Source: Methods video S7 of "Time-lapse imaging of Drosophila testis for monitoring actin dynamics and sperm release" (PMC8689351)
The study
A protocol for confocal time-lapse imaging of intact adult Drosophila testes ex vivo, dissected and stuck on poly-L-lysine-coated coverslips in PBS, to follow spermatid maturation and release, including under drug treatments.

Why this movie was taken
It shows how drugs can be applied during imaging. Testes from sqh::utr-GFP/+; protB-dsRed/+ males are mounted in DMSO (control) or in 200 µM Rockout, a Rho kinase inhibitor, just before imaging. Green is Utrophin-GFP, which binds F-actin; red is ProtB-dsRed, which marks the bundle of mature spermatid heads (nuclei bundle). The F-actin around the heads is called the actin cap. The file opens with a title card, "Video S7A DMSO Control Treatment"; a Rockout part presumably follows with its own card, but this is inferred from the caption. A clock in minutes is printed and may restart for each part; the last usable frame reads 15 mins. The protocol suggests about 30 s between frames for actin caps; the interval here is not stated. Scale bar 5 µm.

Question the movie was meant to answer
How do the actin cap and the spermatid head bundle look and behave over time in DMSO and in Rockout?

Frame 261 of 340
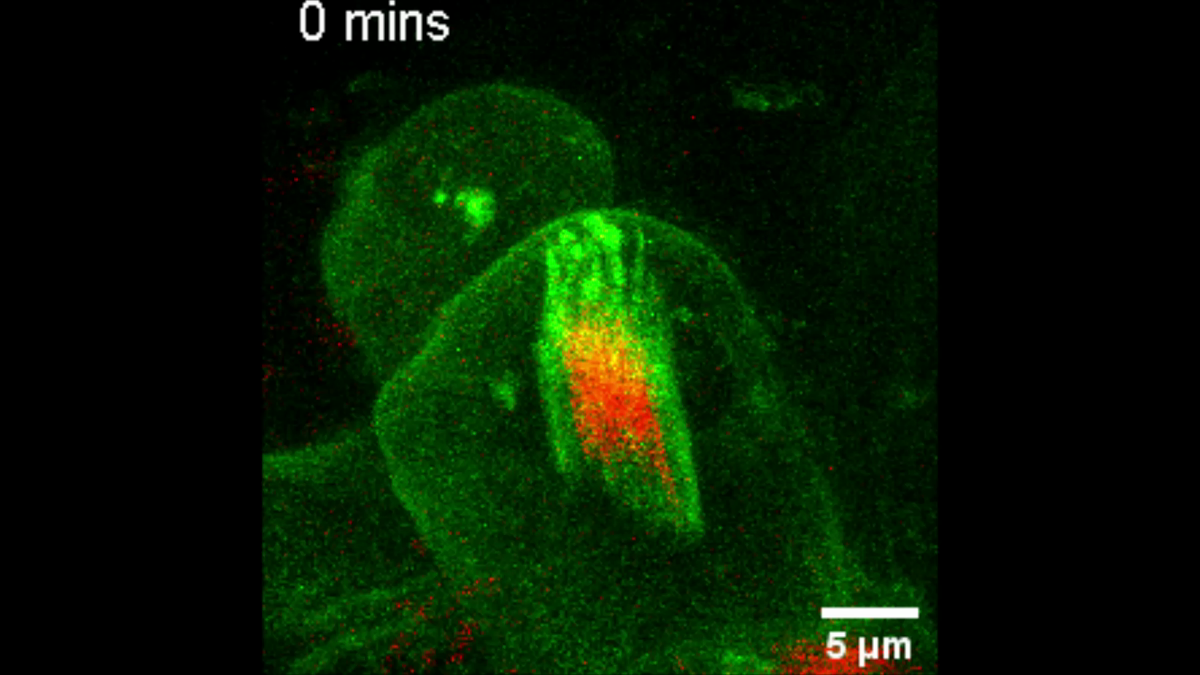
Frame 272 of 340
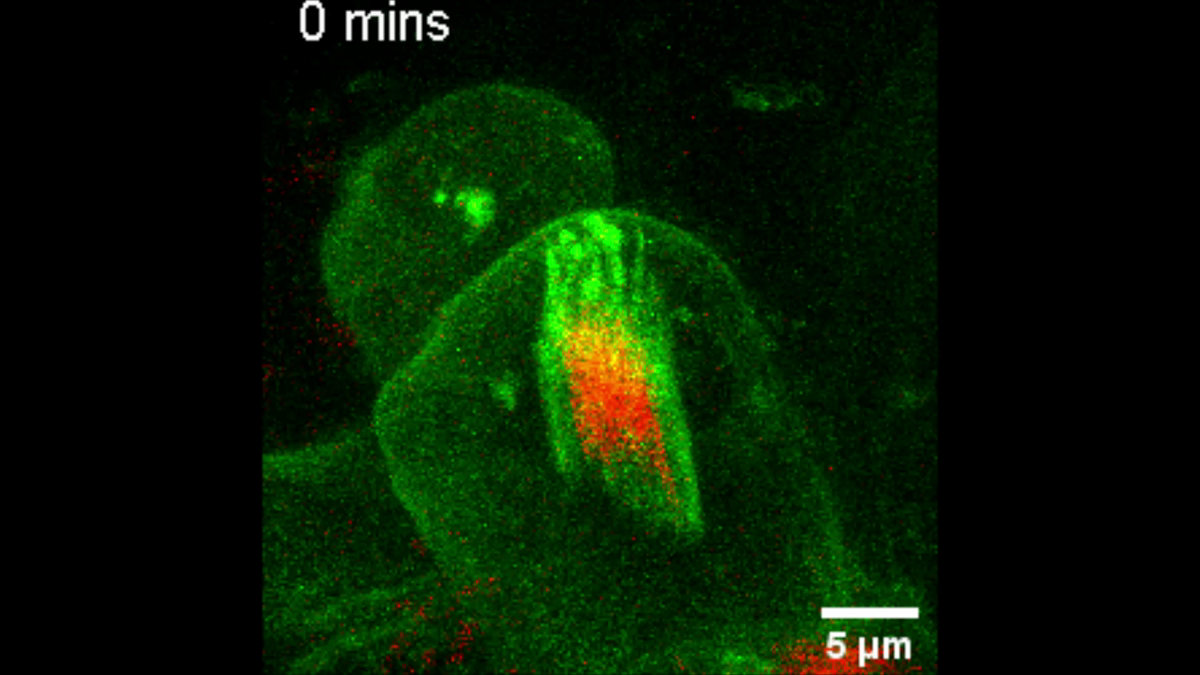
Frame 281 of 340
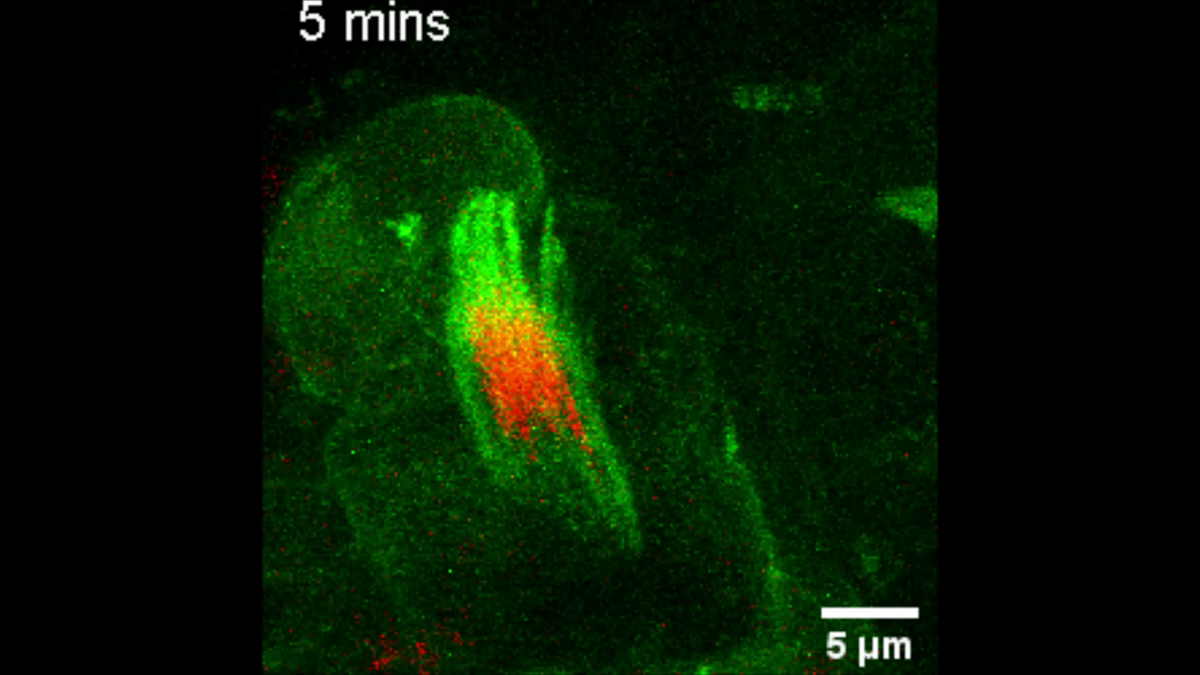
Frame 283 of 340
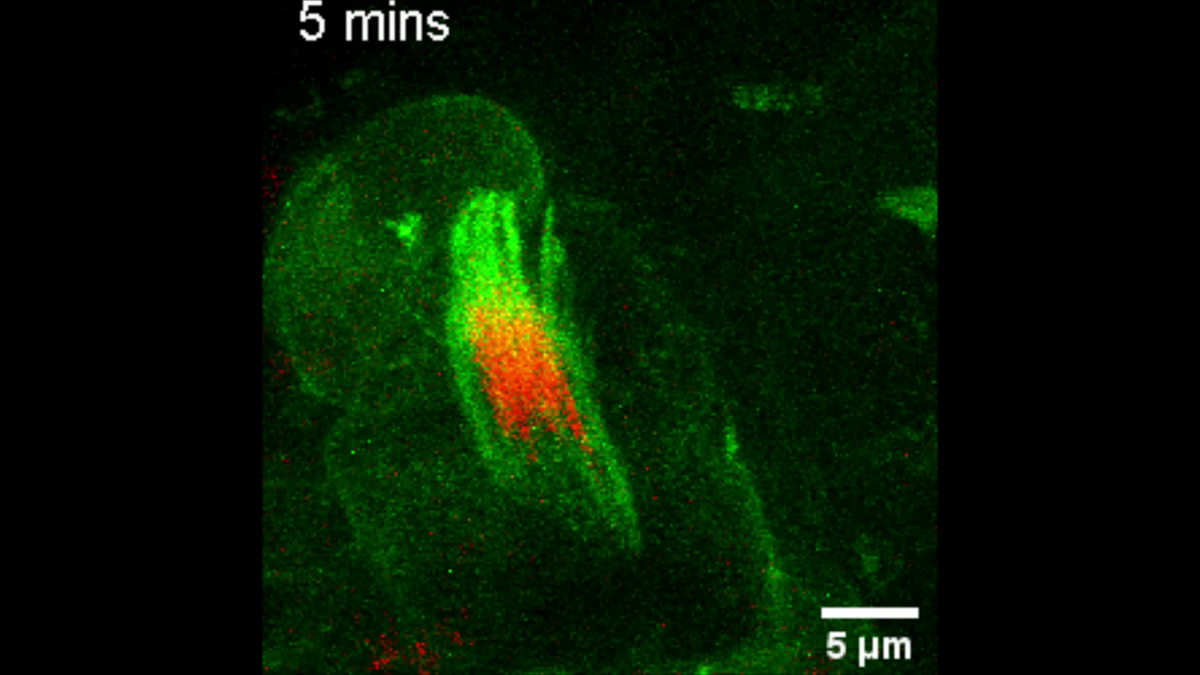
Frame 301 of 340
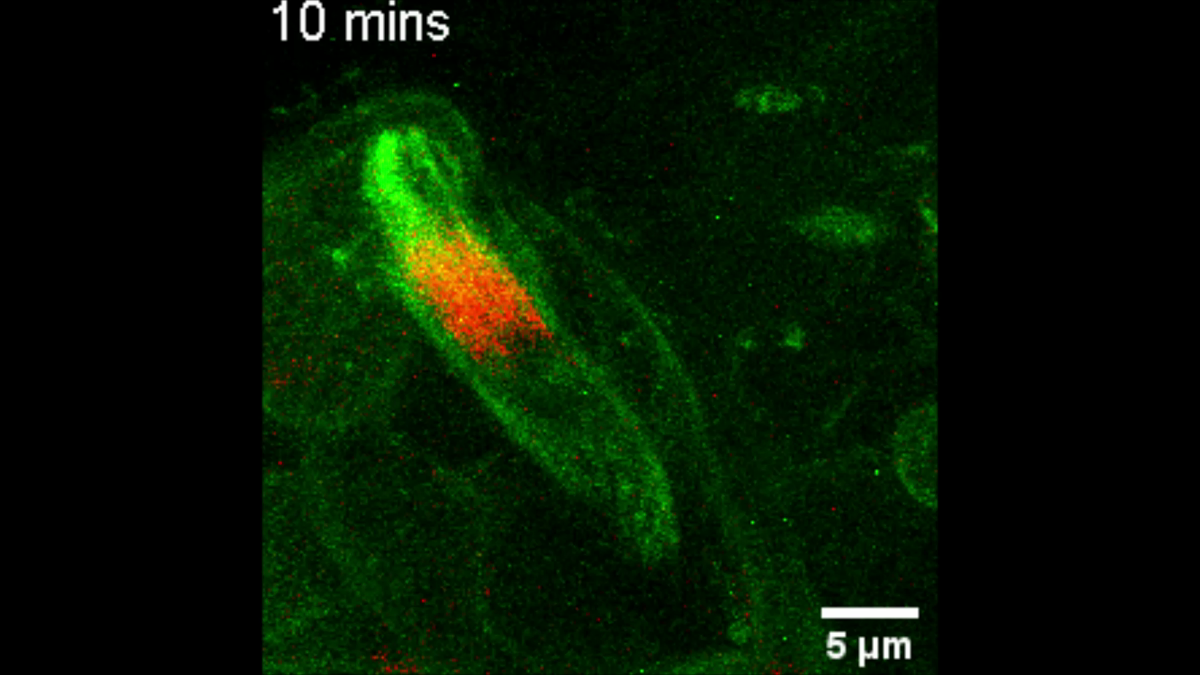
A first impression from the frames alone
The sheathed cyst end lengthens and pivots about a nearly fixed rear end. The notes describe step-by-step shifts and tilts. Taken together, the cap tip sweeps about 13-14 µm in one direction over 15 min, while the visible tail-facing end of the sheath stays within about 2-3 µm of its starting place. By eye, tip-to-rear length grows from about 16-17 µm (0 min) to 19-20, then 26-27 µm. The nuclei stay with the tip, so a nucleus-free sheath opens behind them. A striated actin patch elsewhere in the field hardly moves, which argues against stage drift. The head end may be extending from a rear anchor, for example tails or coils held in place, because a head cyst cell without Rho kinase activity is more extensible. Stretching would also offer a different reason for the thinner cap: similar actin spread over more length instead of net filament loss. The main alternative is that the cyst tilts into the optical plane and reveals more of its length.

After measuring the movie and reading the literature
Actin sheath lengthens behind sperm heads in Rockout
In one fly sperm cyst treated with a Rho-kinase inhibitor, the faint actin sleeve behind the sperm heads looked longer after 15 minutes, but four flat images of one cyst cannot show whether it stretched or a bent part came into view.

Mature fly sperm heads sit in a bundle pushed into a somatic head cyst cell, which caps the tips with actin (caplets) and wraps the sides (basket). The question was whether, with Rho kinase inhibited, this sleeve lengthens from a fixed rear.

What cannot be tested comes first: there is no depth information, no membrane marker, and one Rockout cyst at four time points. Stretch, anchoring and cause remain inferences.

In 1 of 1 Rockout cysts the faint sheath does look longer. By hand landmarks, tip to far rear corner goes from 18.3 to about 28.5 µm. An automatic measure is less generous: 1.3x at a middling threshold, and no growth (20.9 to 16.2 µm) for the bright signal. The far rear corner wanders up to 3.2 µm and returns near its start while the tip moves 13.6 µm, but the other rear edge moves, and the rear changes from two tapered ends to one joined end.

The useful result is where length appears. Tip to nuclei stays at 5-6 µm and the bundle shortens slightly, while the part behind the nuclei grows from about 5 to 17 µm. A straight cyst tilting into the plane would lengthen everything, so that version is excluded. A bent rear part coming into view is not excluded.

Several results count against a true stretch. A patch to the right moves 7.3 µm left, about as far as the tip over the same interval, so the static striated patch rules out stage drift but not tissue movement. That static patch also brightens 40% while sheath green falls 15% and red 17%; this speaks against simple bleaching and leaves focus or depth change open. Spreading of the same actin is compatible with the sums but not shown.

In DMSO, 1 of 1 measurable caps has green ending close to the nuclei's tail end at all four times. No other movie can test repetition.

The paper prints these images as Fig. 4B, with its basket arrowhead following the drawn-out sleeve, and says Rockout shears basket and bundle. Its basket ablation lengthens the bundle, unlike here. It gives no sheath length or rear position in what I read. Kapoor 2021 was not available.

I put a drawn-out, loosened basket at about 45% and a bent sheath entering view at about 40%: close to undecided. Interest is low to moderate, since the basket effect is already named by the authors and only the location of the added length is left.

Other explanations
1. A bent or out-of-range part of the sheath comes into the imaged depth, about 40%. For: uneven tapered ends then a joined end; outlines vanish and new objects enter; the static patch brightens while the sheath and nuclei dim; the paper warns that bundles move and change orientation. Against: summed sheath green does not rise as more sheath appears, though dimming of the rest could mask it.
2. A neighbouring sheath lines up behind the bundle, about 10%. For: the rear changes shape. Against: walls look continuous from the cap at 10 and 15 min.
3. Straight, rigid tilt into the plane, under 5%: cap and nuclei would have to lengthen too, and do not.
4. Stage drift, splice or changed scale, under 2%.
Passive dragging by moving tissue is a rival cause within the best explanation and was not separated from a drug effect.

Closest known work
Nearest opened: PMC8689351 (source), same images and a named basket effect of Rockout. What is left as new is only the measurement: length appears behind the nuclei while cap and bundle do not lengthen, and one rear corner returns near its start.
PMC2683793 (Desai 2009, passages opened): latrunculin B disrupts the actin cap in 10-30 min with F-actin loss, vinblastine loosens the bundle; no Rho-kinase inhibition or sheath lengthening in passages read.
PMC6398457 (Dubey 2019, passages opened): junction marker caudal to the nuclei, a possible anchor; no sheath stretch in passages read.
PMC10645079 (searched inside): no match.
Kapoor 2021 and Dubey 2016 are likely closer and were not available to me, so the remaining novelty is unverified.

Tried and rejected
Structure-tensor fibre angle: coherence 0.03-0.21, not used. Automatic nuclear span at 0 min in a check was contaminated by tissue at the field edge; redone. Tracking of the cyst outline (r about 0.6), the spot in the neighbouring cell (0.61-0.76) and the ring (0.43) was too weak. Automatic sheath length is threshold-dependent and is reported as adverse evidence. Bleaching as the shared cause of green and red loss is not supported by the patch. mmc5 and mmc6 are too low in magnification.

